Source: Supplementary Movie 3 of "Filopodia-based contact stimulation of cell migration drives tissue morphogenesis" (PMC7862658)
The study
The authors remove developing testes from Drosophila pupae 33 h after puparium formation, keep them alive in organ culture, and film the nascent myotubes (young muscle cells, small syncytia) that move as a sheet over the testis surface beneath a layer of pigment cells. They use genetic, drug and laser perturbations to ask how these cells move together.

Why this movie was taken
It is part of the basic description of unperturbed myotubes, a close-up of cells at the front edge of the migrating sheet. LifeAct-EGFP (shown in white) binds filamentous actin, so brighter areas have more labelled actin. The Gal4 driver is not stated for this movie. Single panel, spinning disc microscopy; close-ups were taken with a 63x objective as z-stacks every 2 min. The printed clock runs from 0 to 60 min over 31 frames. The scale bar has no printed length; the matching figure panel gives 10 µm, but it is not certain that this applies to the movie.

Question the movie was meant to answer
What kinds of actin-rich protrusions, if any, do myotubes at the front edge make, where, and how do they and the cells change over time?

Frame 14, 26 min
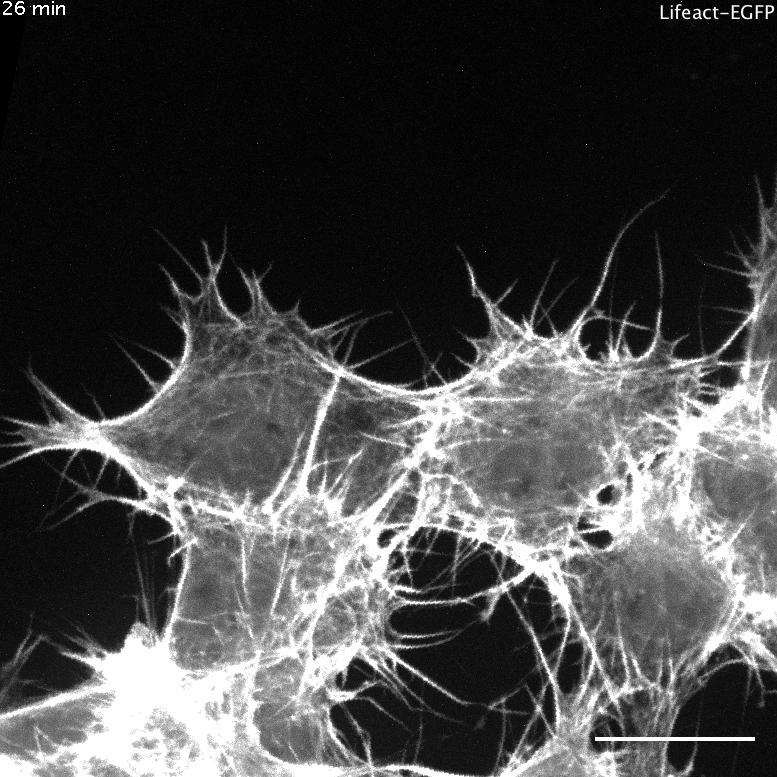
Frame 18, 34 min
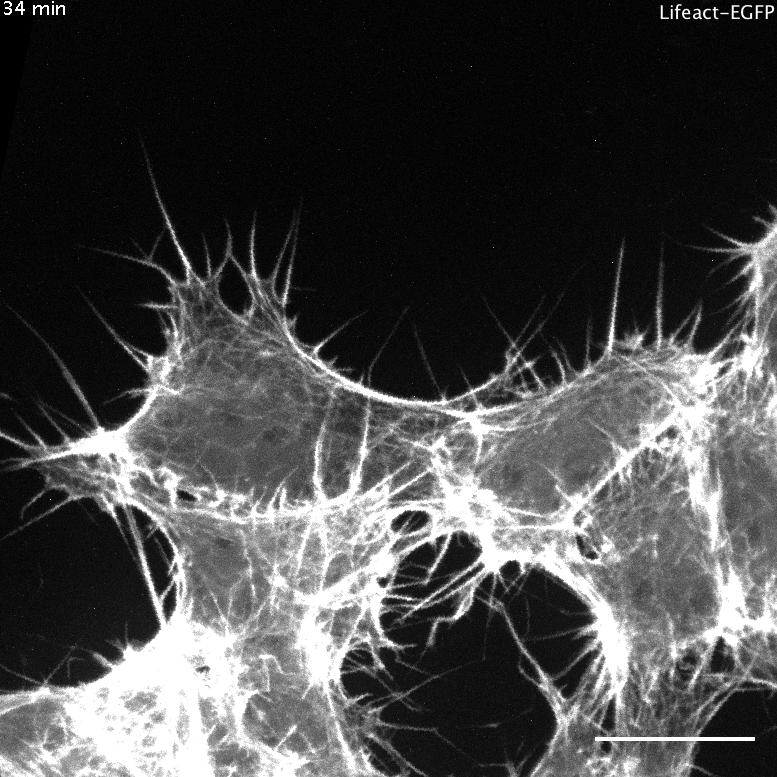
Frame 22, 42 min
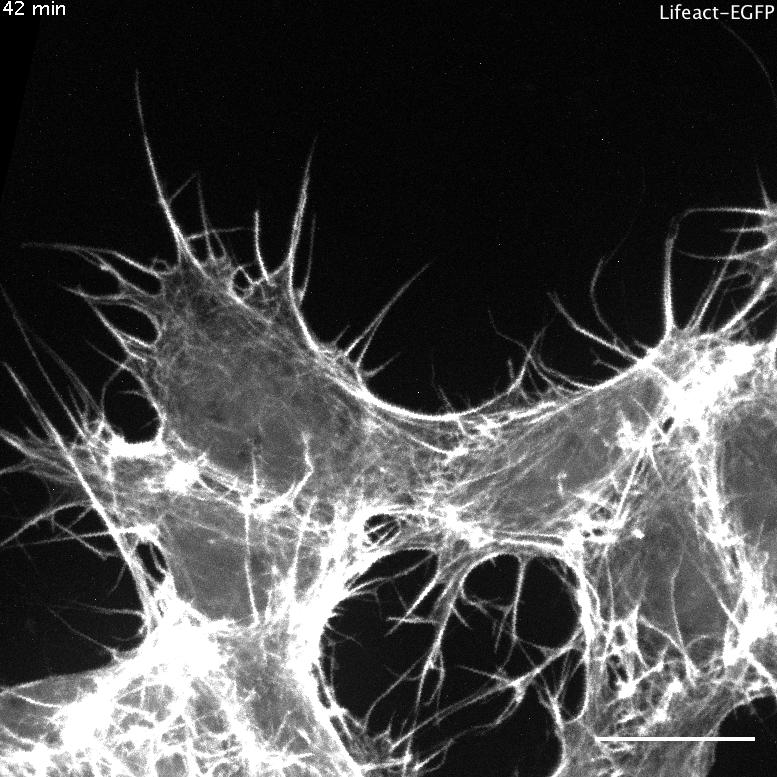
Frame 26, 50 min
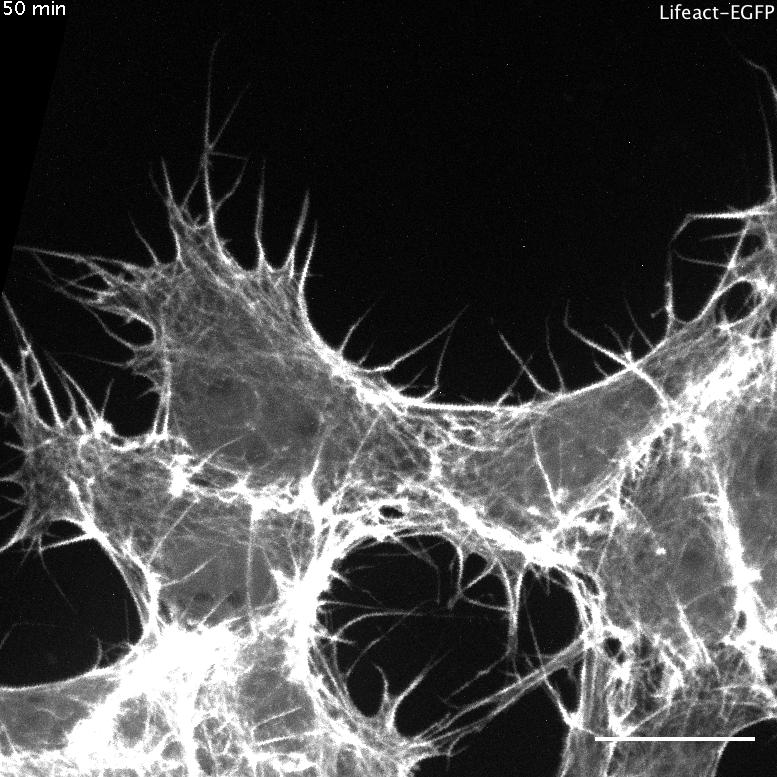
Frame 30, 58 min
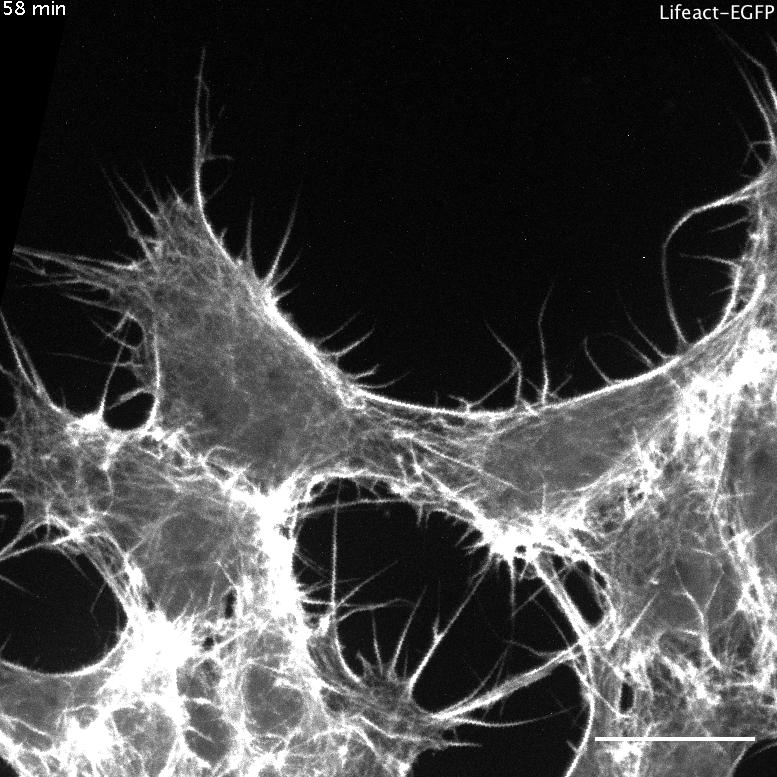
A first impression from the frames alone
Two linked front cells with similar filopodial tufts diverge: one keeps a lobe, the other flattens into a shared concave cable. Seen: from about 14 to 24 min both front cells carry a filopodial tuft, with a short concave edge between them. After about 30 min the central cell's tuft flattens and its edge becomes part of one long smooth actin arc. The left-hand cell's lobe then projects progressively farther ahead of that arc. Known: contractile supracellular cables can restrain protrusion in other migrating sheets. Inference: the cells may compete mechanically, so that when one loses its anchored tuft the cable straightens across it and the other becomes the leader. The notes describe the cable and the lobe, but not this loss of symmetry as one event.

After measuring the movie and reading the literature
Front cell's bulge gives way to concave edge
In one group of young muscle cells at the front of a moving sheet, the middle cell's bulge was replaced by a smooth, inward-curved edge while the cell on its left advanced; filopodia remained along that edge, and the cause was not tested.

What cannot be settled comes first. This movie carries only an actin label, shows one trio of front cells, and has no cut and no marker of adhesion, myosin or cell boundary. The claimed cause, mechanical competition through an actin cable, is therefore untested, and the event was not clearly seen in any of four other movies viewed.

The shape change itself is real in this trio (1 of 1). After thin filopodia are removed from the outline, the central cell's bulge falls from about 87 px at 22 min to zero at 38 min and does not return by 60 min in the stretch measured; the edge then fits one circle closely. The left lobe stays 87-105 px above the trough until 32 min and reaches 226 px at 60 min.

Several measurements complicate it. The central tuft moves right and passes the end of the measured stretch, so some of the loss is a shift and not a disappearance. Filopodia remain along the arc: 2.9 per 100 px before and 2.7 after, near the edge, with a slightly larger fall, 2.6 to 2.2, farther out. The movie was registered, with 13 degrees of rotation removed, nearly all before frame 14. Once this is undone the left lobe does advance; whether the right flank does is unclear, because its trace jumps and depends on the starting time.

The paper offers parts of an explanation. Adhesions are nearly absent from cable edges (Fig. 3k). Rho1 pulses mark retracting protrusions on cable-bearing parts of the edge (Fig. 7a). The authors propose competing protrusions and argue against specialized leader cells. In Movie 9 two front protrusions meet over a concave edge and enclose a gap, a possible fate of such an arc.

My preferred reading, uneven advance with a sideways shift of the tuft, is about even odds. Against it, the flattening starts about 10 min before the left lobe lengthens, which fits local retraction at least as well. Competition is possible, but lobes with arcs between them still form when Rok or myosin is inhibited or depleted (by eye), so contractile restraint is not required for that pattern.

Cables at concave edges and adhesions at convex ones are known in epithelial colonies (PMC10482382). What is left is one example in filopodial muscle cells. Tracking filopodia and adhesions through this change in many front cells, and cutting the arc at 20-30 min, would decide between the readings.

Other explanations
(a) Local Rho1 or myosin-driven retraction of the bulge, with the arc following (about 25%). For: the bulge falls before the left lobe lengthens; the paper reports Rho1 pulses at retracting protrusions, only on parts of the edge with cables (Fig. 7a; M20). Against: nothing direct; no sensor in this movie, untested.
(b) Mechanical competition, the reader's idea: the cable restrains the middle cell and makes the left one leader (about 15%). For: the order of events. Against: one trio; filopodia persist; the paper argues against leader-follower dynamics; lobes with arcs still form when Rok or myosin is inhibited or depleted (by eye, low magnification), so contractile restraint is not required for that pattern, though it may act in wild type. Laser cut of the cable and a count of many pairs are missing and could not be run.
(c) Measurement or viewing artefact: bulge leaving the fixed window, registration, projection of a curved testis (about 10%). For: the tuft crosses x=650; 13 deg of rotation. Against: only 2 deg of turn after frame 14; the convex-to-concave change is plain by eye.

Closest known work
Nearest opened: PMC10482382 (passages): in MDCK colonies concave front edges assemble actin cables and convex edges assemble focal adhesions, with feedback. Same geometry rule; it differs in being epithelial, and the passages read do not follow one cell switching between neighbours. Source PMC7862658 (opened): same cells, cables without adhesions, competing protrusions. What is left as new: one example of a filopodial front cell changing from convex to concave with filopodia remaining. Abstracts only: PMC12527913 (crawling at convex and purse string at concave epithelial edges), PMC9556596 and PMC6718686 (border-cell cables and protrusion restriction), PMC5769643 (testis myotubes need Heartless, cadherin, myosin II), PMC3994776 (cable plus filopodia in small wounds).

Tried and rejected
Phase correlation of whole frames shows little shift because the movie is already registered; bright pixels were used instead. Dark-field debris as a substrate mark was rejected: it fades and leaves the field. My earlier statement that both flanks advance is withdrawn as secure: the x=740 trace jumps and depends on the baseline. A radius range of 193-259 px and a density range of 2.1-3.4 'throughout' in my first draft were wrong and are corrected to 210-259 px and 2.1-3.6. No correlation of the two lobes was calculated: two trends from one trio mean little. M9 (zooming, overlaid markers) and M1 (coarse) were not quantified. The first edge script failed on a missing value and was rerun.

